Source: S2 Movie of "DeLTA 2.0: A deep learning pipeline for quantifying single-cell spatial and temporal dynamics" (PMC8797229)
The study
The authors present software that uses two U-Net neural networks, one to segment and one to track rod-shaped bacteria in two-dimensional time-lapse images, then reconstructs lineages and records features such as cell length, fluorescence and pole age.

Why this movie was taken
It is a generality test. The images come from another laboratory and none of them were used in training; the already trained model was applied without modification. Phase contrast images show a dense population of Bacillus subtilis growing in a microfluidic device; the paper says the device has chamber edges and features such as support posts. Strain, medium and any treatment are not stated. Overlays are drawn by the software: coloured outlines mark individual cells, and a cell can be followed by its colour; white arrows mark divisions called by the software; white dots mark new poles and coloured dots old poles. Colours are not fluorescence. Single panel, 100 frames, one frame per minute, frame number printed at lower left. No scale bar.

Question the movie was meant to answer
How does the software segment and track cells in crowded images of a kind it was not trained on?

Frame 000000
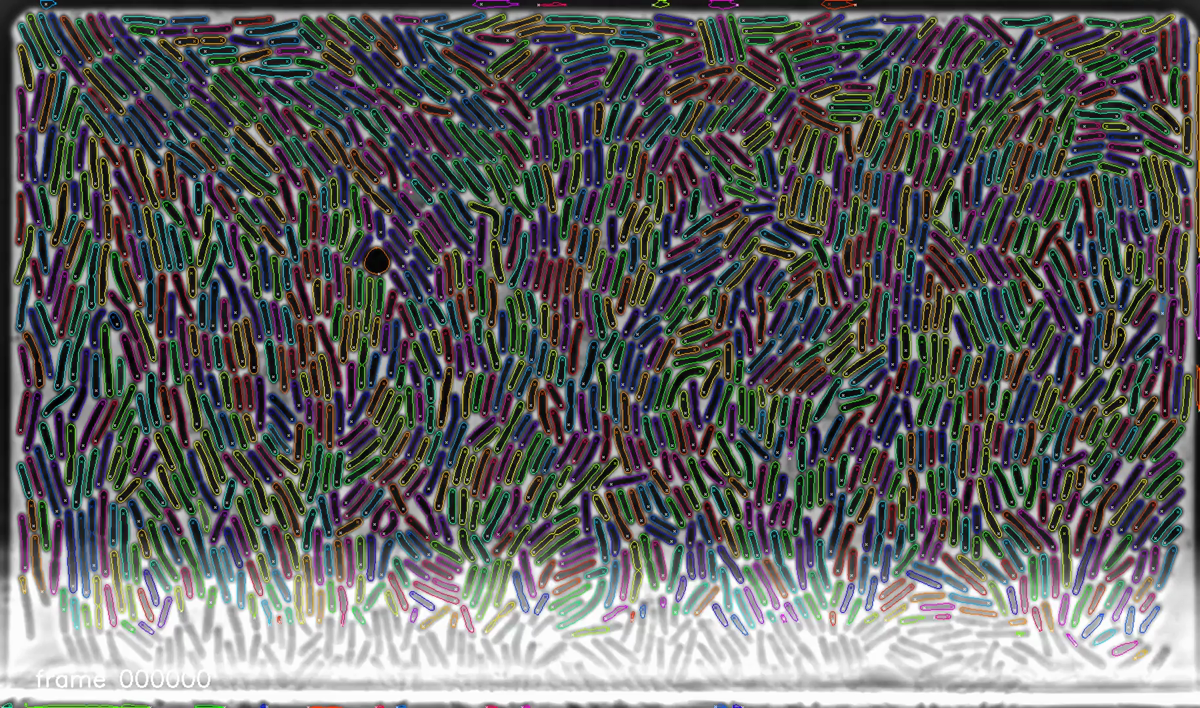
The system is a confluent, probably one-cell-deep sheet of *Bacillus subtilis* confined in a shallow microfluidic chamber. In this species each rod lengthens by inserting new wall along its sides, keeps its width nearly constant, then builds a septum near midcell under FtsZ control. Each daughter therefore inherits one old pole and one new pole made at the septum. Because the chamber is already full, any growth must push neighbours, probably toward an outlet. The bright side, opposite the straight wall, may be that outlet, though one frame cannot show flow.

The rods are packed side by side in locally aligned patches, as stiff growing rods tend to be. Many lie flat along the straight wall, while much of the interior points toward the bright side, and misaligned patches meet at disordered junctions. Lengths vary and some outlines pinch near the middle, suggesting an unsynchronised population with some cells close to division; a few rods are bent, perhaps by crowding.

The round dark body is probably a support post, yet the software outlines it as a cell, and it misses the palest rods at the bright margin. Pole ages have no history yet, so these first assignments say nothing about true ancestry. Tracking will test whether lineages survive such crowding.

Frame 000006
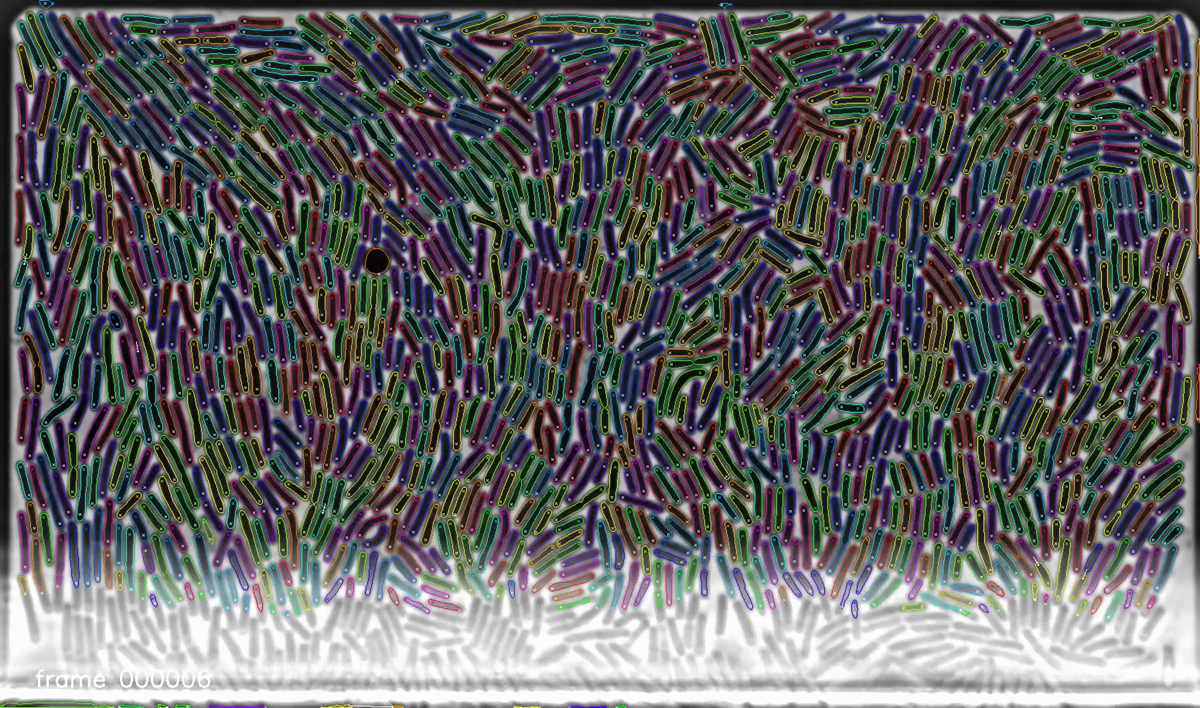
The population is growing and dividing while already confined, and it is pushing its surplus cells outward. Over six minutes rods beside the straight wall stay put, and displacement rises almost in proportion to distance from that wall before levelling off in the outermost rows. That profile is expected if each layer adds its own elongation to what lies behind it, and it supports the earlier guess that the bright side is the outlet. The stretch is about 0.7% per minute, which would double the population in roughly 100 minutes if packing stayed constant and all growth left this way. Pale rods already reach the outer lip, so the edge is not spreading into empty space; arriving cells must replace departing ones.

Software-called divisions appear at scattered sites in different minutes, consistent with an unsynchronised population. Most daughters probably stay end to end because their neighbours leave little room to turn, so the aligned patches persist. The round body stays fixed as cells shift, strengthening its reading as a post.

Outlines pull back along the whole open side between clock frames 4 and 5, although rods remain visible there, so those lineages end through lost detection, not cell death.

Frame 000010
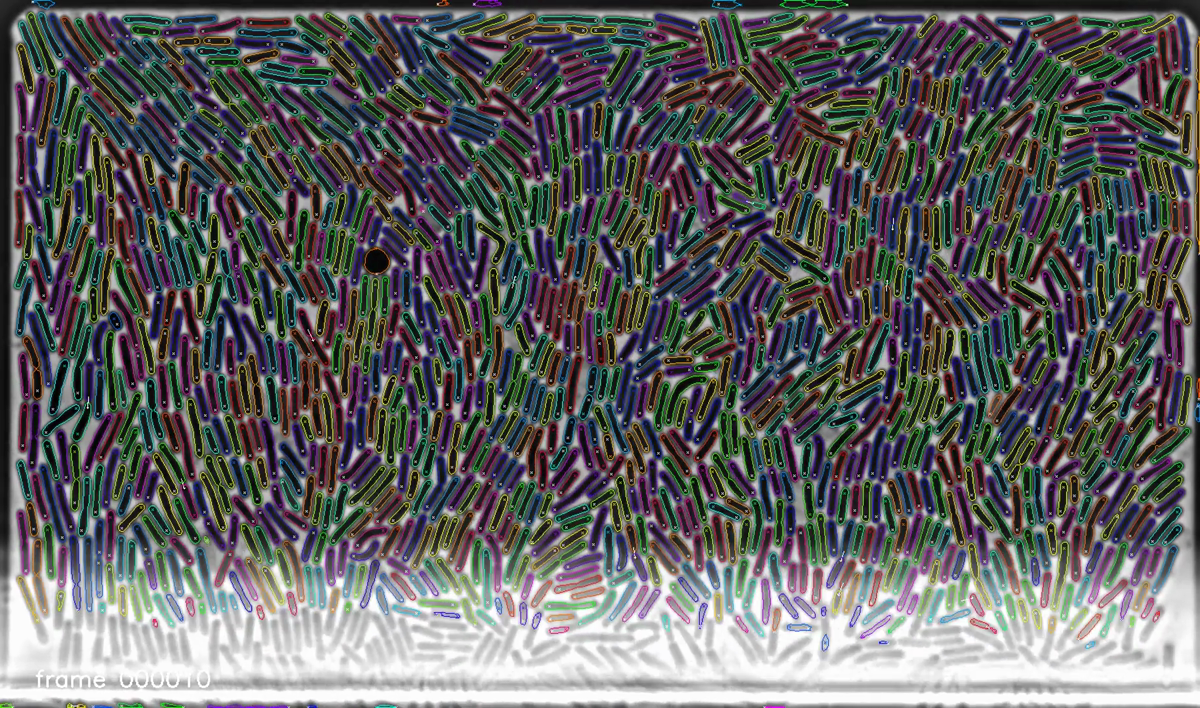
The population keeps turning elongation into outward flow. Over these frames the rods nearest the open side move roughly three times as far as a strongly curved cell deeper in the sheet. The displacement extends into the packed layers, so cumulative growth pressure explains it better than medium flow simply carrying off loose cells at the edge, though flow could still help remove them.

Between clock frames 8 and 9 cells at almost every depth move about twice as far as in neighbouring minutes. Growth could hardly double throughout the chamber for one minute and then return, so this step probably spans a missing time point.

Called divisions remain scattered and unsynchronised. In the interior, several daughter pairs stay end to end along the mother's axis, supporting the earlier guess that crowding limits their turning. This lets lineages form short files, and the local alignment lasts despite new cells.

Detection at the margin fluctuates, with outlines now reaching slightly farther out. Thin fragments there come and go within a minute, so division calls among these overexposed-looking rods are weak evidence of septation. Outlines along the chamber wall are not cells.

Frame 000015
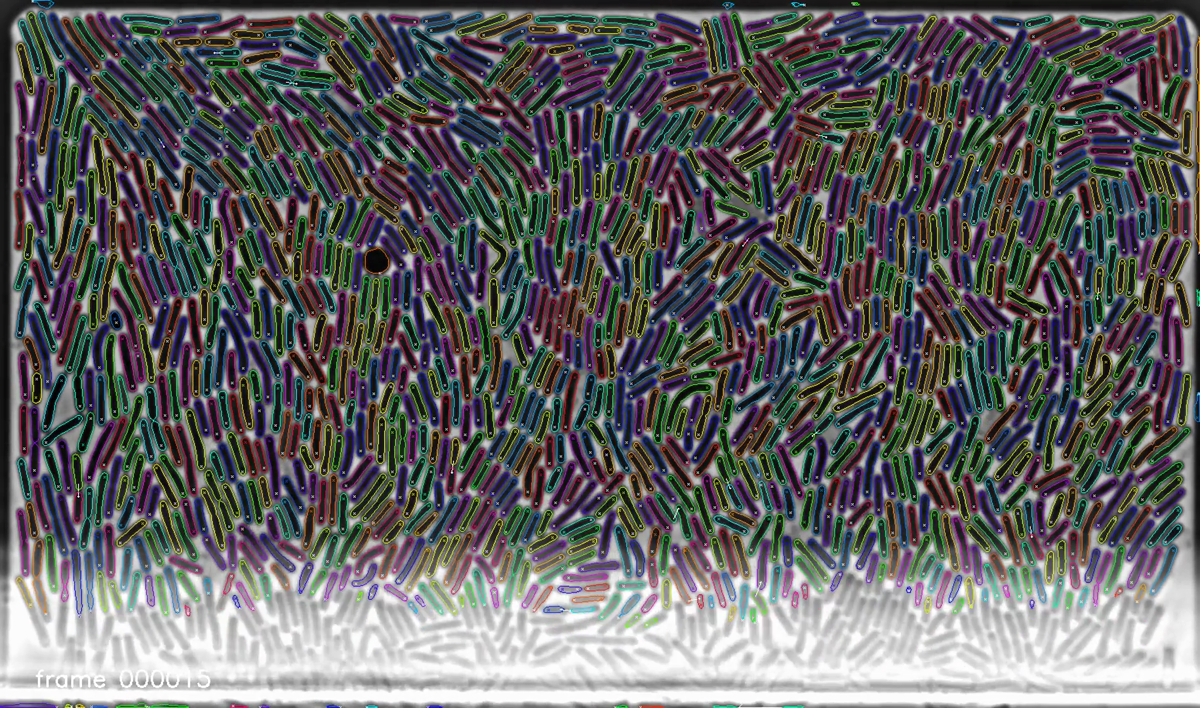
The sheet's outflow is uneven along its edge. On the side away from the post, one group of rods surges outward between clock frames 10 and 11, at two to three times the speed of most neighbours, and part of it is still fast at 12; by 13 most rods there have slowed again. Growth adds pressure continuously, so a local surge probably reflects a slip: edge cells in the way shifted or left, perhaps helped by medium flow, and the rods behind advanced together. The deep interior changes much less.

Between 12 and 13 that edge appears to become a dense front of outward-pointing rods, but most of those rods were already standing there, and the ones lying across the outlet remain. They draw somewhat closer and look hazier, and they lose their outlines in the same minute as the rest of the open side. A detection loss right across the chamber fits a change in image contrast or focus better than a mechanical event, so those lineages probably broke because pale rods lost contrast, not because cells jumped.

Deeper in, scattered divisions continue and the aligned patches persist. Grey haze in some gaps may be cells squeezed out of focus, which would challenge the single-layer reading, but the phase halo could also produce it.

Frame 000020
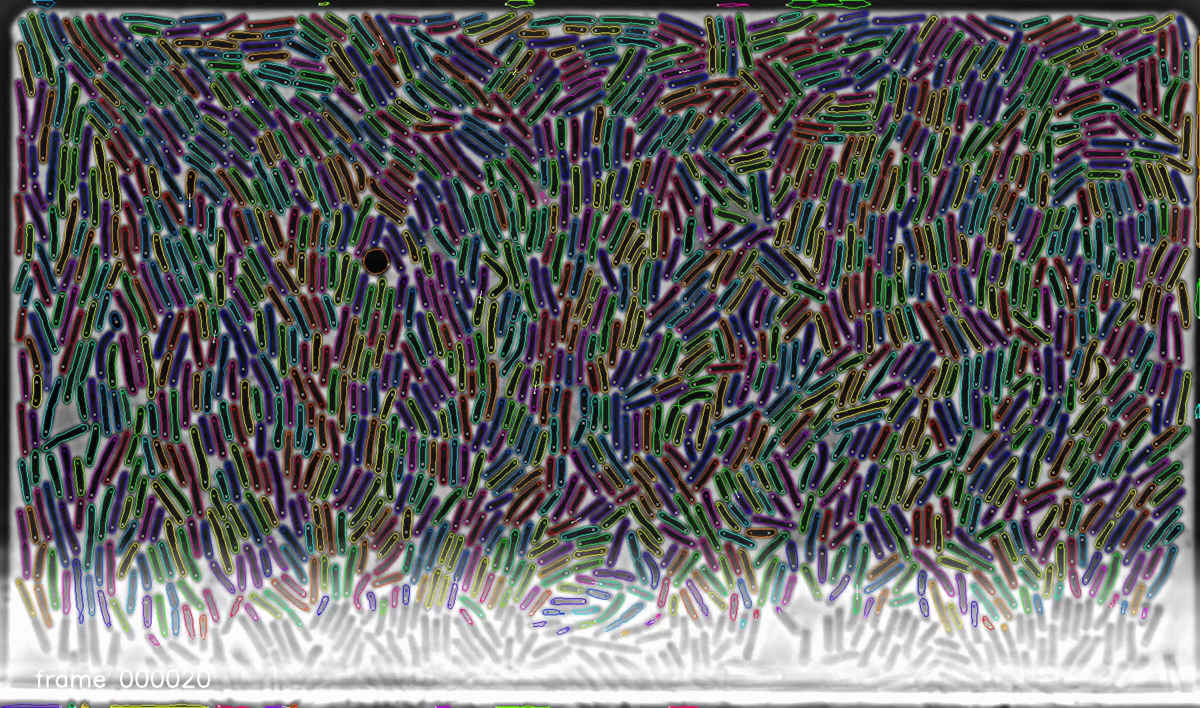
The sheet sheds part of its crowded edge over several minutes. On the side away from the post the front is still packed at clock frame 16, loosens by 17, and by 18 a bay has opened in it. The step from 17 to 18 again moves the whole sheet about twice as far as its neighbours, so it probably covers two minutes. The bay's outermost rods have probably left through the outlet, pushed by growth and perhaps carried off by medium flow. The bay is no smaller at frame 20, so neighbouring rods do not flow in like a liquid. They probably brace against one another, and refilling waits for elongation and reorientation behind.

Deeper in, the strongly bent cell has shifted slightly outward past the stationary post, so slow transport reaches the interior too. Scattered divisions continue and the aligned patches largely persist.

Beside the bay, outlines again capture whole rods closer to the outlet, so the earlier detection loss was temporary. Those regained identities need not continue the broken lineages. Grey haze also appears within newly loosened gaps, and its source remains unresolved.

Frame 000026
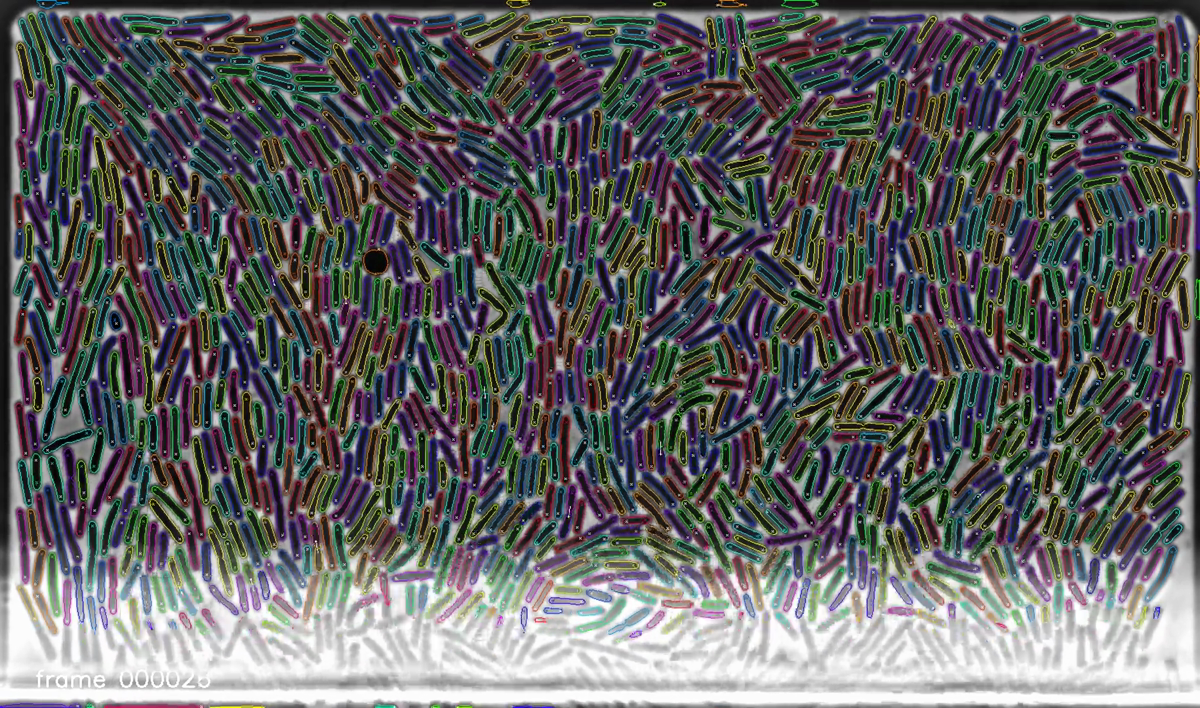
The sheet is running another loosen-and-refill cycle at the outlet, now followed to closure. Gaps persist through clock frames 22 and 23 while rods there spread out and some turn across the outlet; by 25 and 26 a denser layer occupies the former bay. Rods from behind probably supply it, since continued elongation leaves them nowhere else to go, with local loss of edge cells setting when they advance.

A few layers inward, two long rods drift outward and rotate until they lie across the flow. Neighbouring files probably advance unevenly and turn them by shear. One divides around frame 24, its daughters still end to end: septation proceeds under crowding, and local alignment is reshaped by transport as well as growth.

The deep sheet barely moves. Outlines reach farthest while edge rods are separated, then stop short as the layer closes, so detection probably depends on packing as well as brightness.

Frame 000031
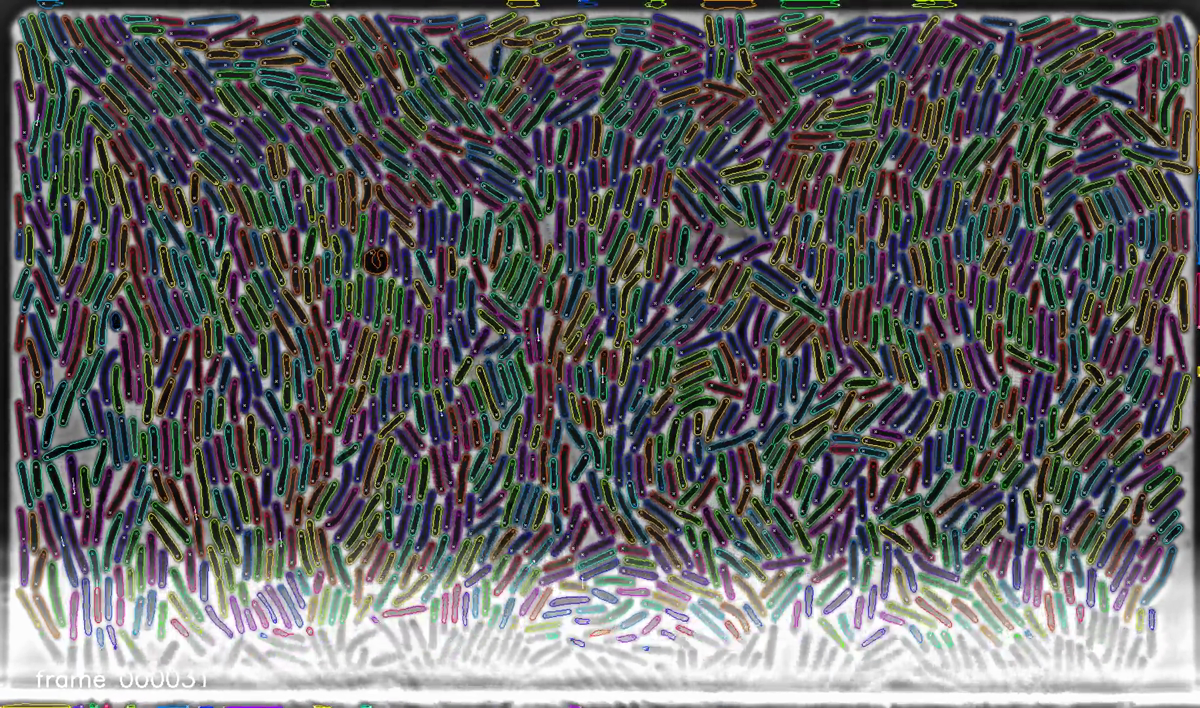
The sheet moves whole groups of rods outward without another large slip. A compact bundle beside the post drifts slowly as a unit, keeping its parallel packing, while a patch of rods lying across the outlet persists as it shifts into the bright margin. Lateral contact probably makes neighbours move together, so orientation is carried along faster than it is erased. The step from clock frame 26 to 27 is about doubled across the sheet, so it probably spans two minutes.

The sharply bent cell a few rod lengths from the post divides at its bend. It is one V-shaped outline at 26, pinched at the apex by 27, and the software calls the division at 29, leaving two rods meeting at an angle. A septum hidden at the bend could have served as a hinge, or a cell already bent by crowding divided there. Scattered divisions elsewhere mostly leave daughters in line.

Triangular gaps persist where misaligned patches meet, because stiff rods fit poorly there. Their plain grey interior may simply be medium beyond the cells' phase halos, weakening the earlier suggestion of cells squeezed out of focus.

From frame 29 the post's false outline gains an irregular inward loop, though the post stays fixed: a segmentation error.

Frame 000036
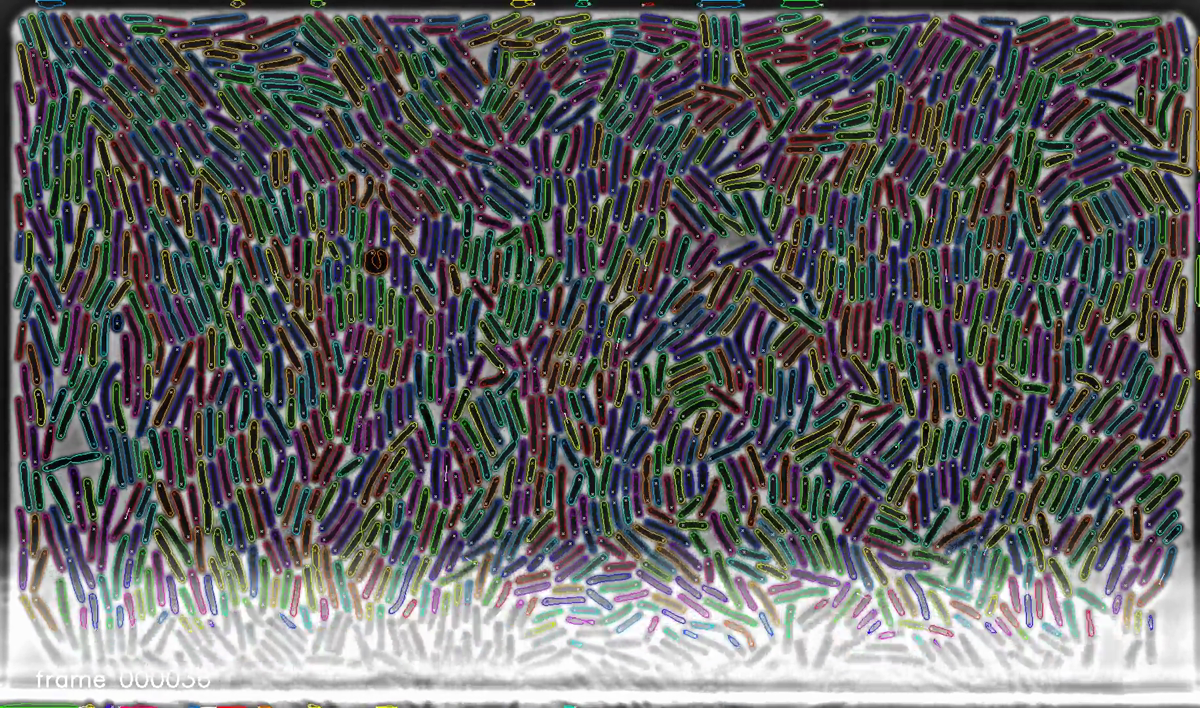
The sheet keeps shedding its growth outward without another large slip, and the flow now stretches the packing locally. A junction of crosswise rods close to the outlet drifts steadily outward, roughly twice as far as a misaligned rod several rows behind it. This spread in speed supports cumulative growth: outer cells carry the elongation of everything behind them.

In that deeper row, a small gap between splaying rods widens and persists, although no cell has visibly left. Outer neighbours probably moved or turned away faster than nearby elongation could fill the space. The older triangular gaps near the side walls barely change, so stiff rods can hold such voids where flow is slow.

Scattered divisions continue, without visible synchrony. Along half of the open margin, outlines retreat in the later minutes as pale rods pack densely there, while they still reach looser rods along the other half. This supports packing as a limit on detection, and those lost lineages are not deaths.

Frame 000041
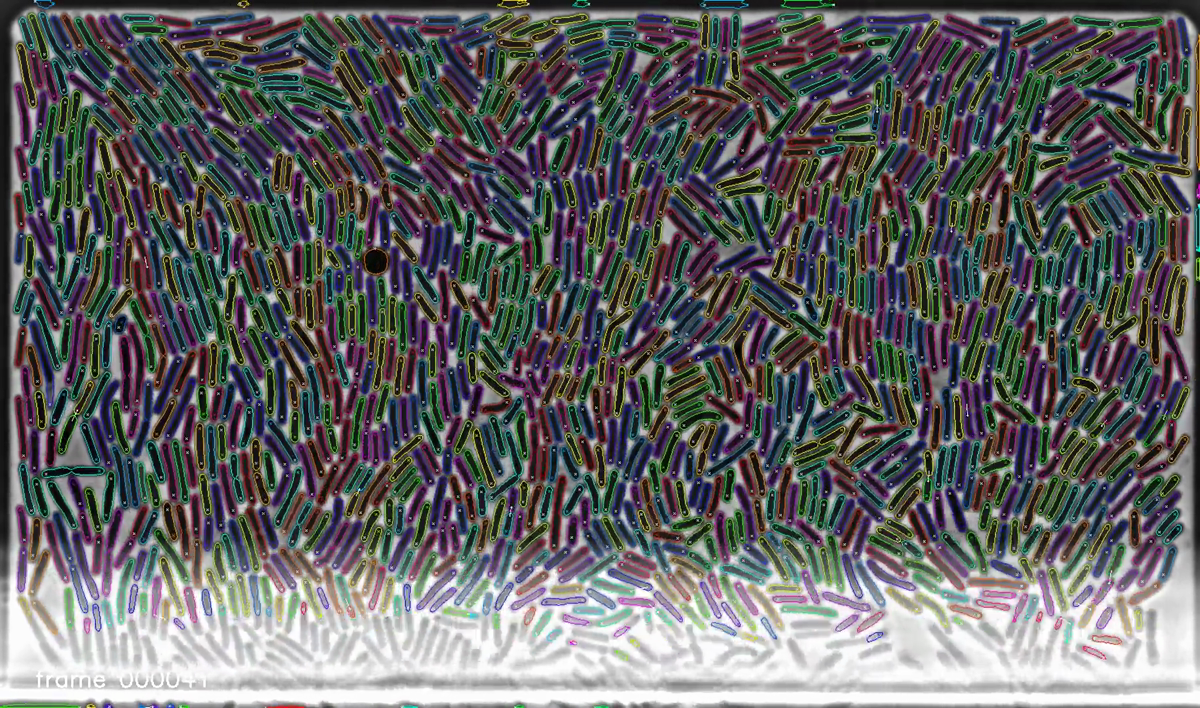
The sheet is slipping again, locally, at the outlet. A fluid-looking void opens just behind the margin by clock frame 38 as a rod on its outer side swings across the outlet and moves outward. Neighbouring edge rods spread, and a separate bay opens at the edge itself by 39. Rods behind then slide into the inner void, nearly filling it by 41, while the edge bay is still open. Loss of edge cells probably removed the support on one side, and stored growth pressure pushed the next rows forward, since elongation alone would hardly fill the inner void in three minutes.

The smaller gap several rows deeper persists, as does the one by the side wall, where braced rods shift and turn only slightly. A void's lifetime therefore seems to depend on local outflow. Rods entering the grey void without displacing visible cells favours medium there.

The half of the margin on the post's side stays densely packed, and scattered divisions continue. The software goes on outlining the post as a cell; from frame 37 that false outline merely loses its inner loop.

